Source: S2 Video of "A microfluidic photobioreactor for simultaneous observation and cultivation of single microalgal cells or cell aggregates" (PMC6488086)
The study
The authors build a PDMS-glass chip with shallow chambers (4.5 µm high) that keep algae in a single layer, and an LED unit that sits in the objective revolver of an inverted microscope. They use it to grow the green alga Chlorella sorokiniana (strain 211-8k) on light at different intensities.

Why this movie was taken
It is the middle of three light levels tested (19, 110 and 1941 µmol/(s m²)). The on-screen label reads 110 mmol/(m²s); the paper gives 110 µmol. Medium is TP (no acetate), perfused through neighbouring channels, at about 30°C and ambient CO2. There is one panel: transmitted-light colour images, 40x air objective. No fluorescent marker is used; green is the cells' own colour. The LED is switched off during imaging. The paper states one image every 30 min; the printed clock runs from 0.0 to 30.0 h in the frames supplied. Scale bar 10 µm.

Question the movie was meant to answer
What does an algal cell in the chamber do over time at this light level, in size, shape, number and arrangement?

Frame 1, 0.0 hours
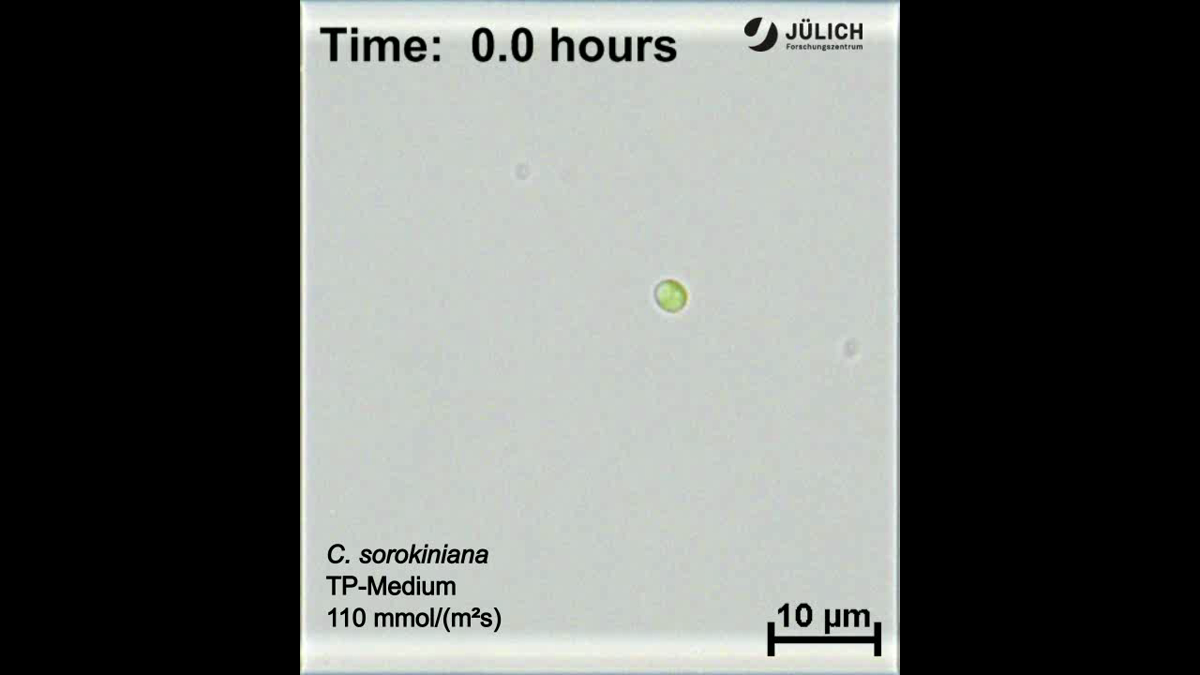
A single *Chlorella sorokiniana* cell sits alone in the chamber at the start of its growth phase. It is a round, non-motile green alga about 3 µm across, judged by the scale bar, so it should still fit freely under the 4.5 µm ceiling. Its pigment is chlorophyll in the one large chloroplast that Chlorella cells carry. Here that pigment fills most of the cell, leaving slightly paler patches that could be the nucleus and cytoplasm, a starch-sheathed pyrenoid, or just uneven plastid thickness; the image can't separate them.

TP medium has no acetate, so the cell must build itself from light and CO2: photosystems supply ATP and NADPH, Rubisco fixes carbon, and the surplus goes to starch, protein and wall. In other work, Chlorella grows several-fold inside its wall, then divides its nucleus and plastid repeatedly (multiple fission) and releases two, four, eight or more autospores when the mother wall breaks. How far a cell grows before it commits to dividing sets the daughter number, and light sets the growth rate.

The movie asks how this plays out at 110 µmol/(s m²). The small size and smooth, undivided interior suggest a young cell, probably a recently released autospore, though its history wasn't recorded.

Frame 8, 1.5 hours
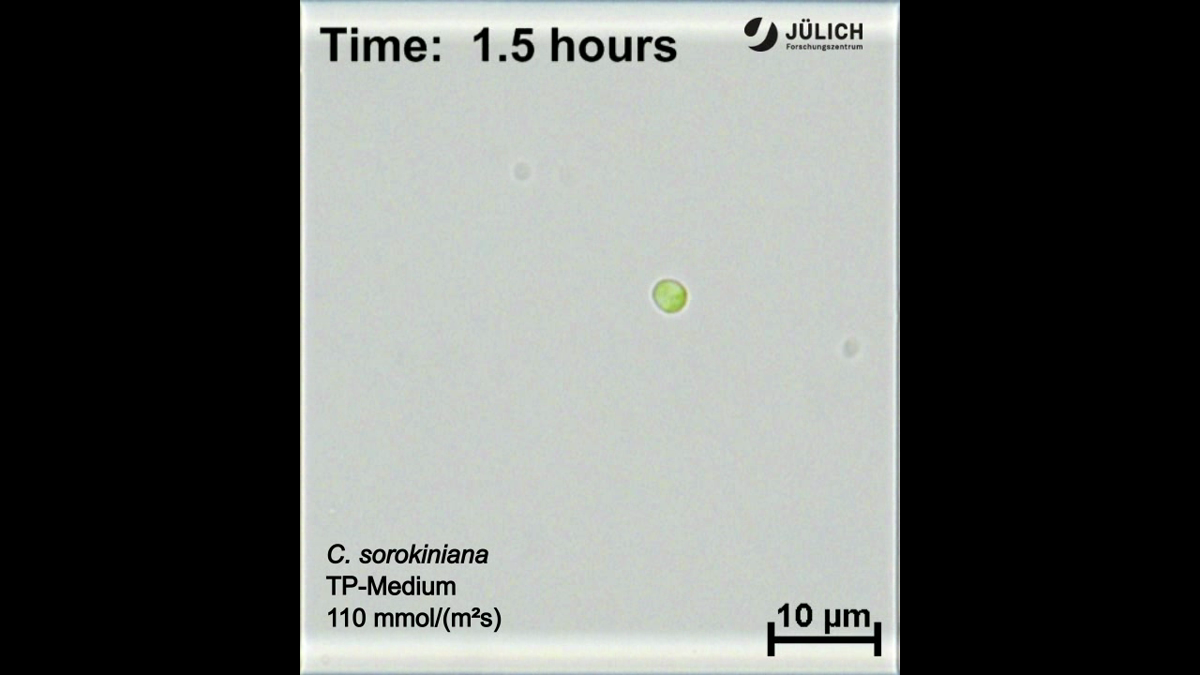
The cell is still in its growth phase and has not begun to divide visibly: it remains a single, round, unpartitioned body with chlorophyll through most of its interior. It is slightly broader than at the start, by only about 0.1 µm, which a small focus change could produce, although it widens a little at each half-hour. If real, even a 4-5% gain in diameter would mean about 13-15% more volume, so 1.5 h of carbon fixation could be adding plastid and cytoplasm with little outward sign. The wall would have to extend to accommodate that.

The paler patches inside look rearranged and less distinct. Slow rotation of the cell, a shift of the plastid or the focus change could each explain this, so it is not evidence of plastid or nuclear division.

The cell has barely moved, as expected for an alga without flagella in a chamber whose medium is exchanged mainly by diffusion from the neighbouring channels.

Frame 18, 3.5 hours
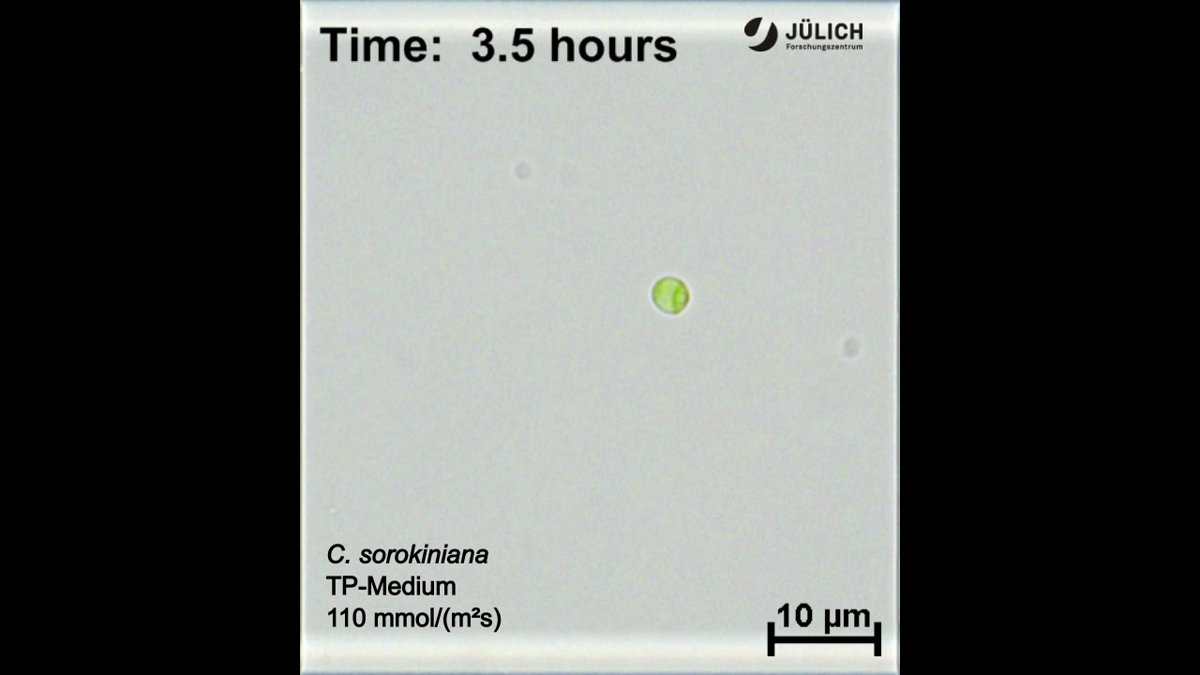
The cell is still growing and has not divided. Its diameter has risen from about 3.2 to 3.5 µm since 1.5 h while staying nearly round, which makes the slight broadening suspected earlier more credible as real growth. If it is close to a sphere, that is roughly 25-30% more volume in two hours, though the edge is too blurred for a reliable rate. Carbon fixed in the light is probably going into plastid, cytoplasm and stored starch, with the wall yielding to turgor as new material is added.

The interior has become more sharply patterned. From about 3 h, a dense curved band of chlorophyll borders a small, round, paler body near one side. This could be the pyrenoid, where Rubisco is concentrated, set in the thick part of the chloroplast; in other work, low CO2 favours its starch sheath. A vacuole, the nucleus, or a plastid edge turned into view would look similar. The band doesn't split the cell into daughters, so I wouldn't call it a septum.

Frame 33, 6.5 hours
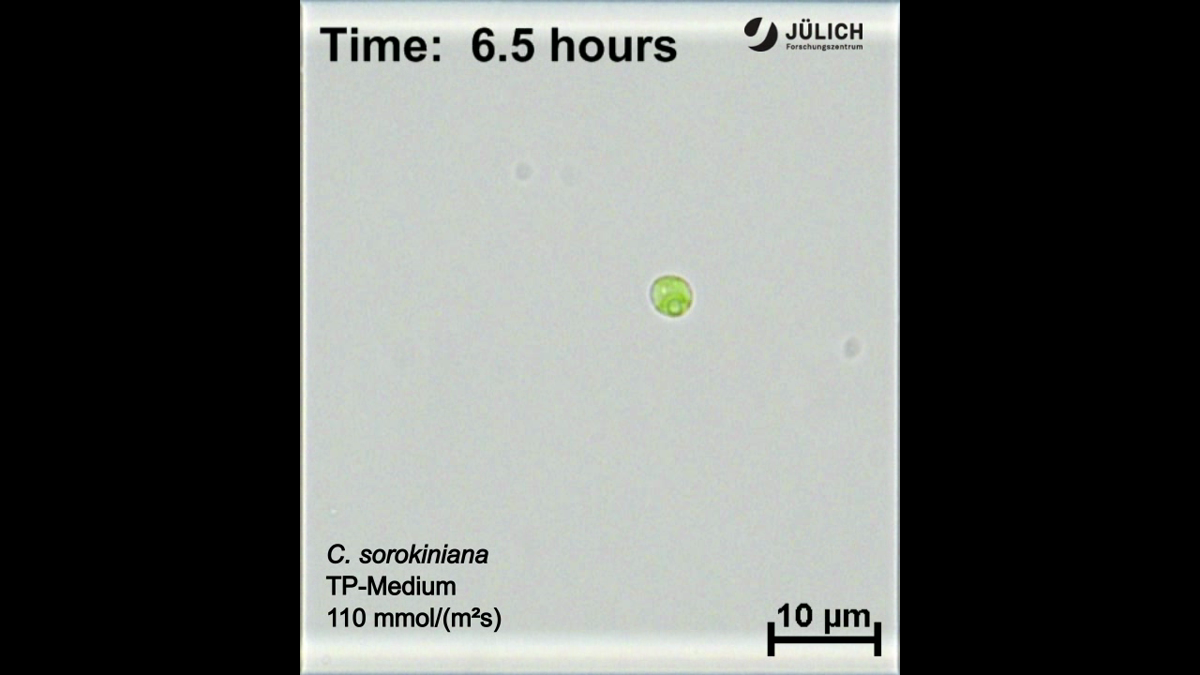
The cell is still growing as a single photosynthetic unit and has not divided. Its diameter has risen steadily from about 3.5 to 3.9 µm while staying round, roughly 40-50% more volume if it is spherical, so growth is now well beyond focus error. It has probably come close to doubling its starting volume, and it is nearing the 4.5 µm ceiling. Chlorophyll stays strong across the larger body, suggesting that the plastid is growing with the cell.

The small round body has persisted and become sharply outlined by a dense rim, which argues against a mere plastid edge turned into view. A pyrenoid with its starch sheath now fits best, though a vacuole or the nucleus isn't excluded. Between 5.0 and 5.5 h it shifted around the periphery along with the dense chlorophyll beside it, so the whole cell probably rotated, or the plastid reoriented. No partition crosses the cell, and there is still only one such body, so nothing yet shows preparation for fission.

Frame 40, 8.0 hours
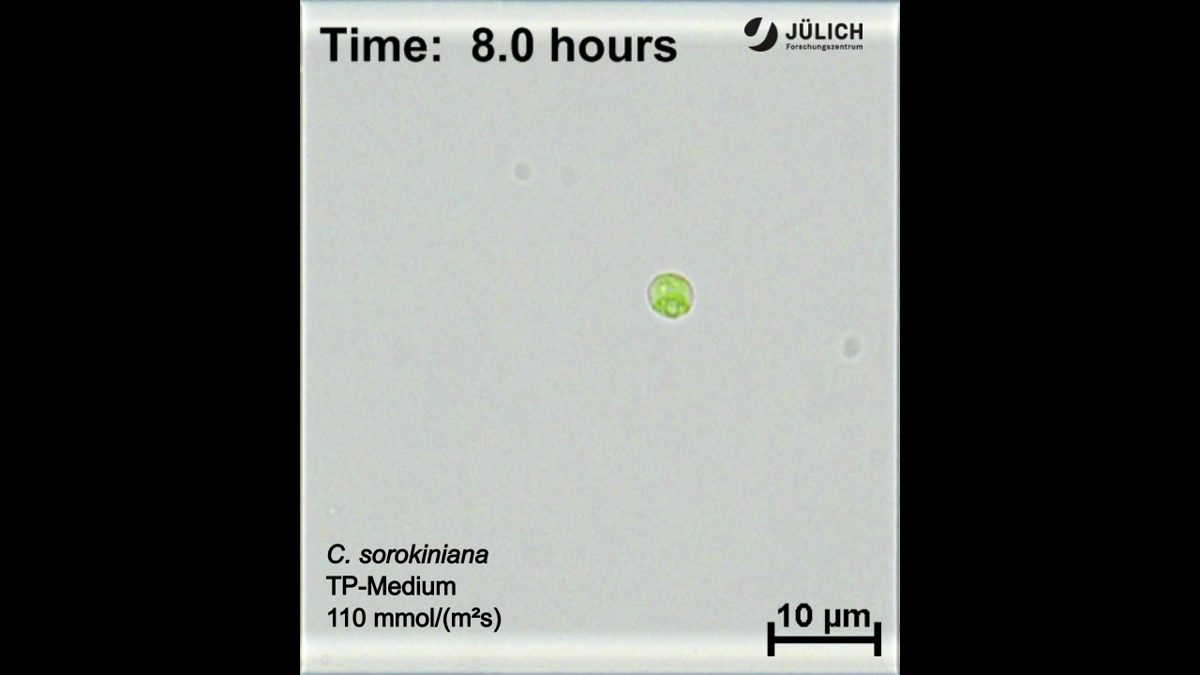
The cell is still growing, and its contents are becoming more visibly polarised, with no division yet. Its diameter has risen gradually from about 3.9 to 4.2 µm, roughly 25% more volume if it remains a sphere, so carbon fixation still seems to be paying for steady expansion. The 4.5 µm ceiling leaves little headroom; beyond that, contact could flatten the cell and make its width overstate its volume.

Dense chlorophyll has spread to both sides of the small round body, forming a cap at that end of the cell, while the rest looks paler. This fits a cup-shaped plastid seen from the side, with the pyrenoid in its thick base and the nucleus and cytoplasm probably toward the opening. Starch around the pyrenoid could add to the granular contrast. A slight tilt or focus change might also sharpen this view. The cap's edge isn't a convincing septum, and I still see only one such body, though early plastid or nuclear division could be hidden in an unlabelled cell.

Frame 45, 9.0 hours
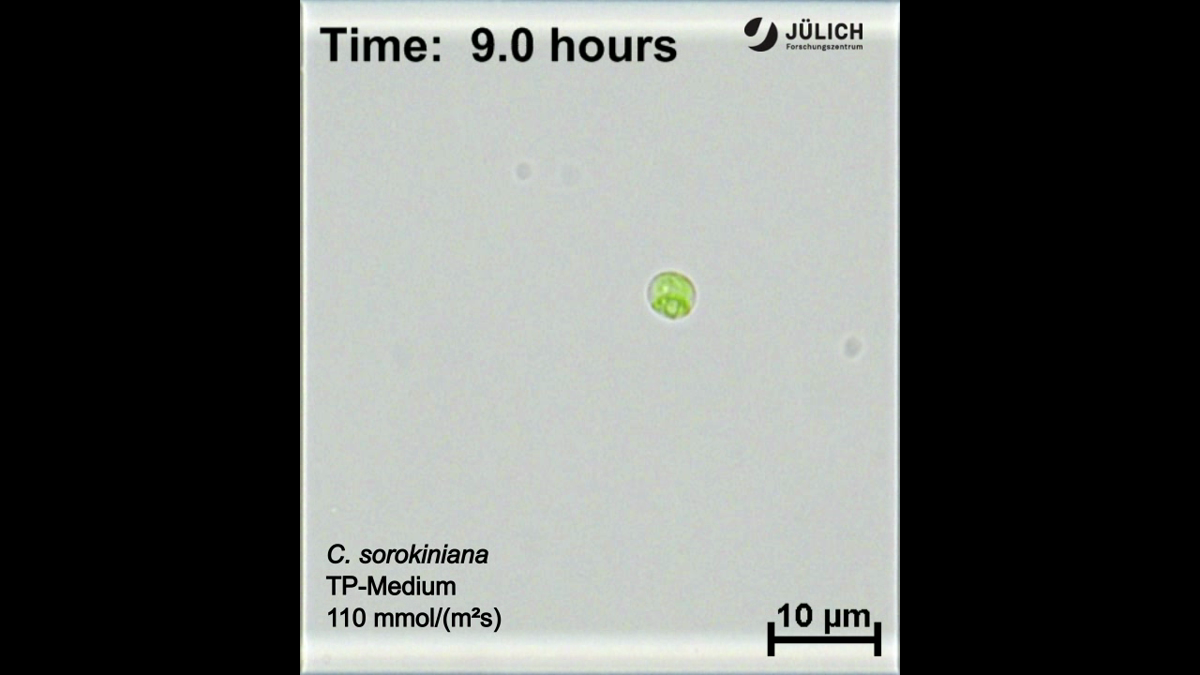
The cell is still growing, and its polarised layout is holding, with no visible division. Its diameter has edged up from about 4.2 to 4.4 µm, at most about 15% more volume and close to measurement error for this interval alone, but in line with the steady trend. It now almost spans the 4.5 µm chamber height, so the ceiling may soon limit growth in depth.

The dense chlorophyll cap and the single pyrenoid-like body have kept their position throughout the hour, apart from rocking by roughly 10°. That stability supports a real thick plastid base over a passing tilt. The cap's inner border is crisper, and a pigment-poor margin shows along the cell's flanks, probably cytoplasm or vacuole that the plastid doesn't cover. The border could also be an early cleavage plane, and the smooth outline cannot exclude one, because Chlorella protoplasts divide inside an intact mother wall. But it sits off-centre and follows the edge of the dense plastid, so a plastid boundary is the better reading.

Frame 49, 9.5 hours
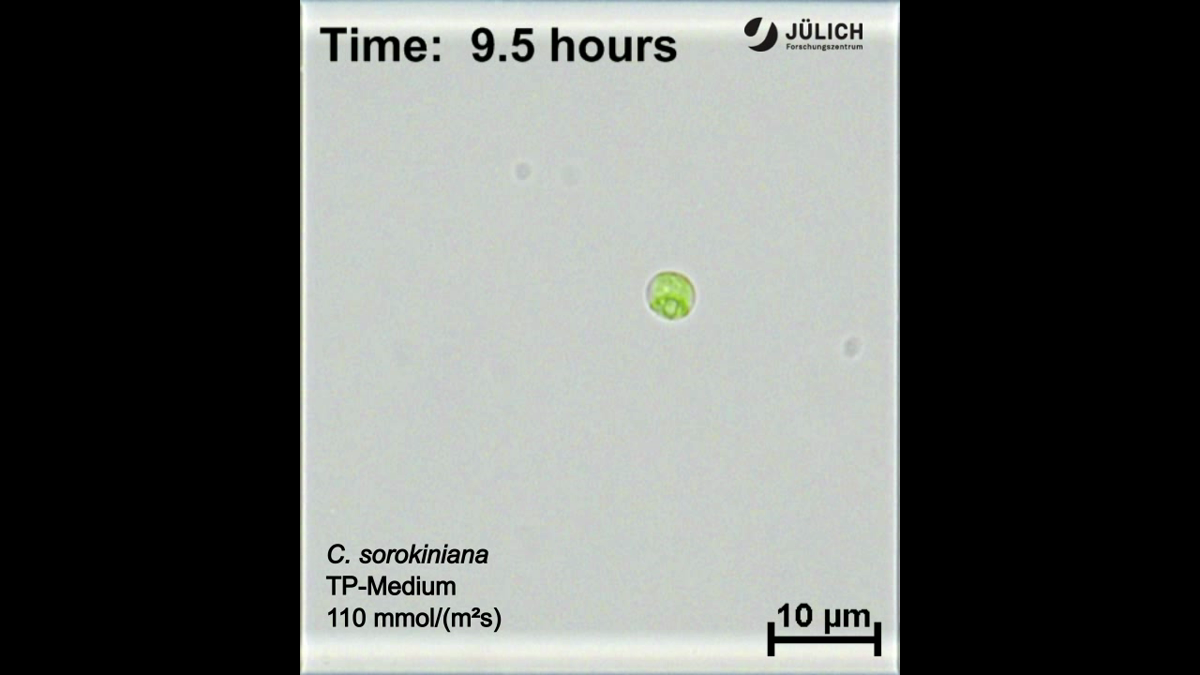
The cell remains in its growth phase and has widened by about 0.1 µm in this half hour, from about 4.4 to 4.5 µm. One such step is close to the measurement limit, but it matches the steady pace of the hours before, so nothing suggests that growth or carbon fixation has paused.

The dense part of the plastid has changed slightly in outline. Its inner border, nearly straight across the cell at 9.0 h, now arches over the pyrenoid-like body and falls away toward the flanks. A cleavage plane should persist or extend across the cell, so this weakens that reading and favours thick plastid wrapped around a pyrenoid. A small tilt of the cell or plastid could produce the new profile, as could slight reshaping of the plastid. There is still one such body and no partition across the cell, so fission has not visibly begun.

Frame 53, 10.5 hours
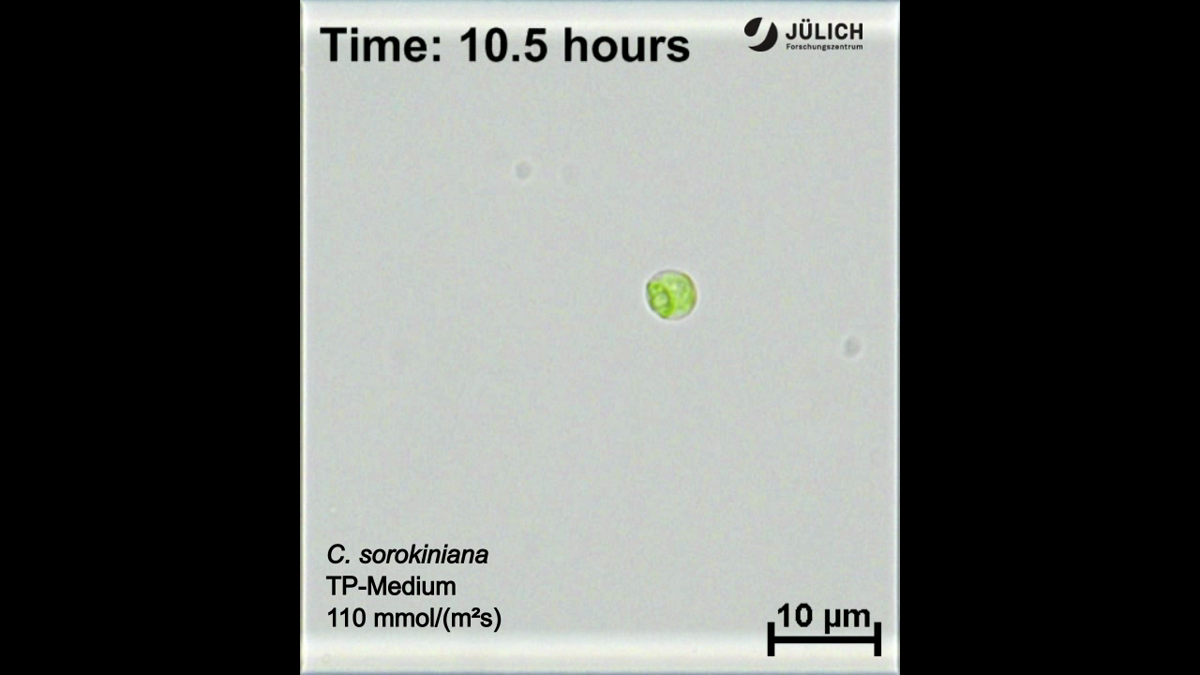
The cell is still growing as one undivided unit, and its contents have turned as a block. The pyrenoid-like body, the dense plastid around it and the pigment-poor flanks swung together by roughly 50-60° around the periphery. Most of this happened by 10.0 h, with only a small further shift by 10.5 h. Keeping the same relative layout fits rotation of the whole cell better than plastid remodelling, though the protoplast turning inside its wall would look alike. Slight flow or slipping against the chamber surfaces may have driven it, which suggests the cell isn't yet firmly clamped.

This turn runs the same way around as the one at 5.0-6.5 h. The diameter has risen from about 4.5 to 4.7 µm, just past the ceiling height, so flattening may begin to make width overstate volume.

The dense lobe's inner border is again distinct and gently curved. Its persistence leaves early cleavage possible, but with one pyrenoid-like body and no partition reaching across the cell, a plastid edge still fits better.

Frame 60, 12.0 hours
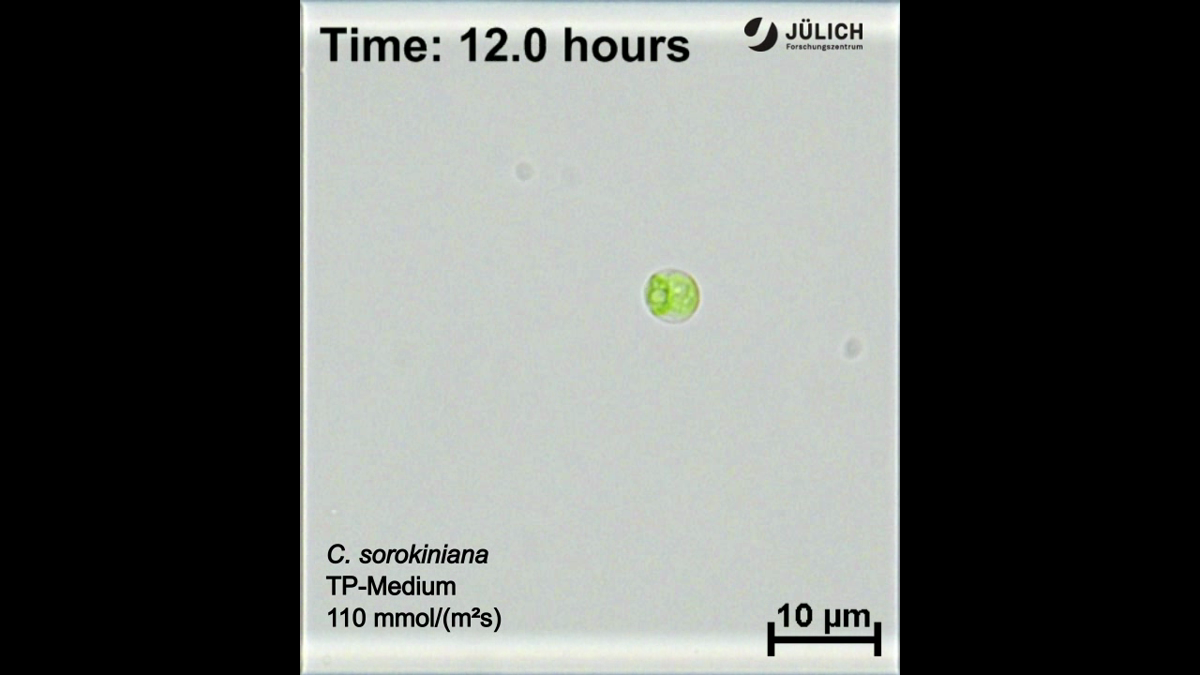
The cell is still growing, and its plastid now looks more clearly two-lobed, though division isn't established. Its diameter has risen from about 4.7 to 5.1 µm, past the nominal 4.5 µm ceiling, so it is probably slightly flattened unless the PDMS gives. The volume gain is then nearer 20% than the 27% of a free sphere.

The contents turned a further 20-30° in the same direction, mostly between 11.0 and 11.5 h, so the cell or its protoplast can still rotate. The dense lobe's inner border now runs nearly straight through mid-cell, with pigment-poor gaps at both ends. Small pale bodies, perhaps starch grains, dot the other lobe.

This keeps early plastid division or cleavage open, although a tilted view of a folded plastid would look similar. I still see only one clear pyrenoid-like body.

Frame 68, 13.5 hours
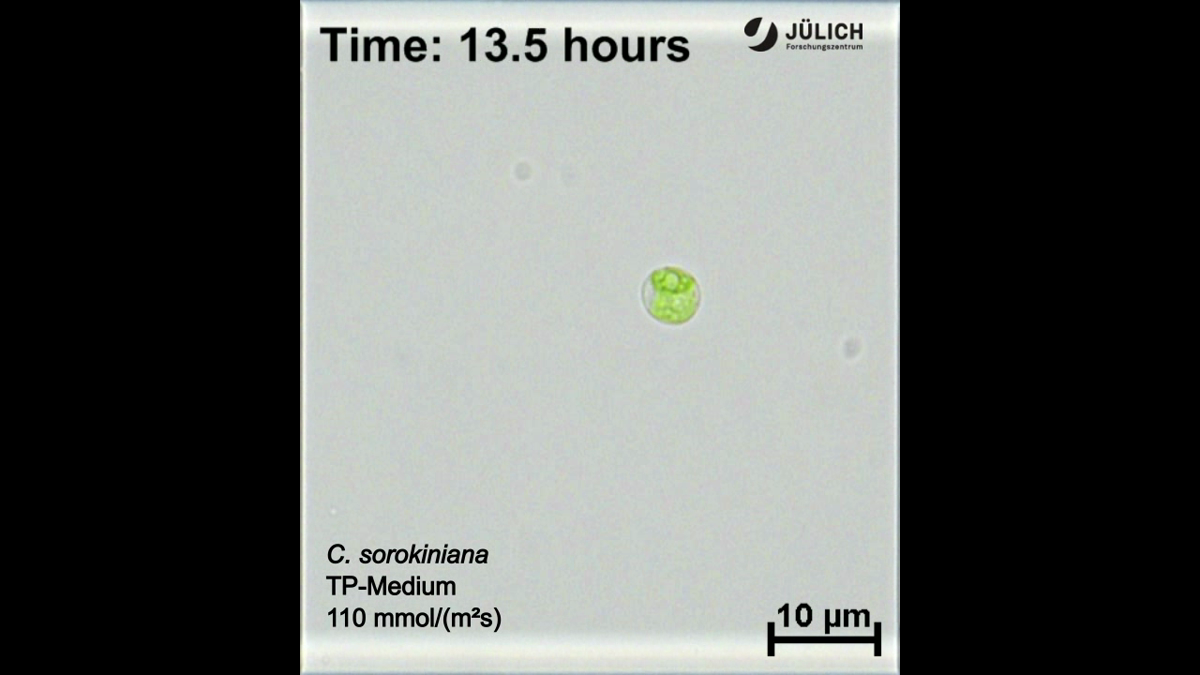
The cell is still growing and undivided, and its contents have turned again as a block. The pyrenoid-like body and dense lobe swung about 80-90° around the periphery, slowly until 13.0 h, with more than half the turn by 13.5 h. The pigment-poor flank moved with them, so whole-cell rotation, or the protoplast turning within its wall, fits better than plastid remodelling. At 5.3 µm wide, up from about 5.0, the cell still isn't firmly clamped; the PDMS may yield slightly. The volume gain is perhaps 10-15% if its height is limited.

The pigment-poor flank is now a broad, clear crescent inside the wall, probably cytoplasm or vacuole, perhaps with the nucleus, exposed partly by a tilt. Local retraction of the protoplast before cleavage is also possible. The two chlorophyll lobes appear joined through a waist, which favours one folded or indented plastid, though early constriction or overlapping daughters would look similar. Small pale bodies around the single pyrenoid-like body may be starch grains.

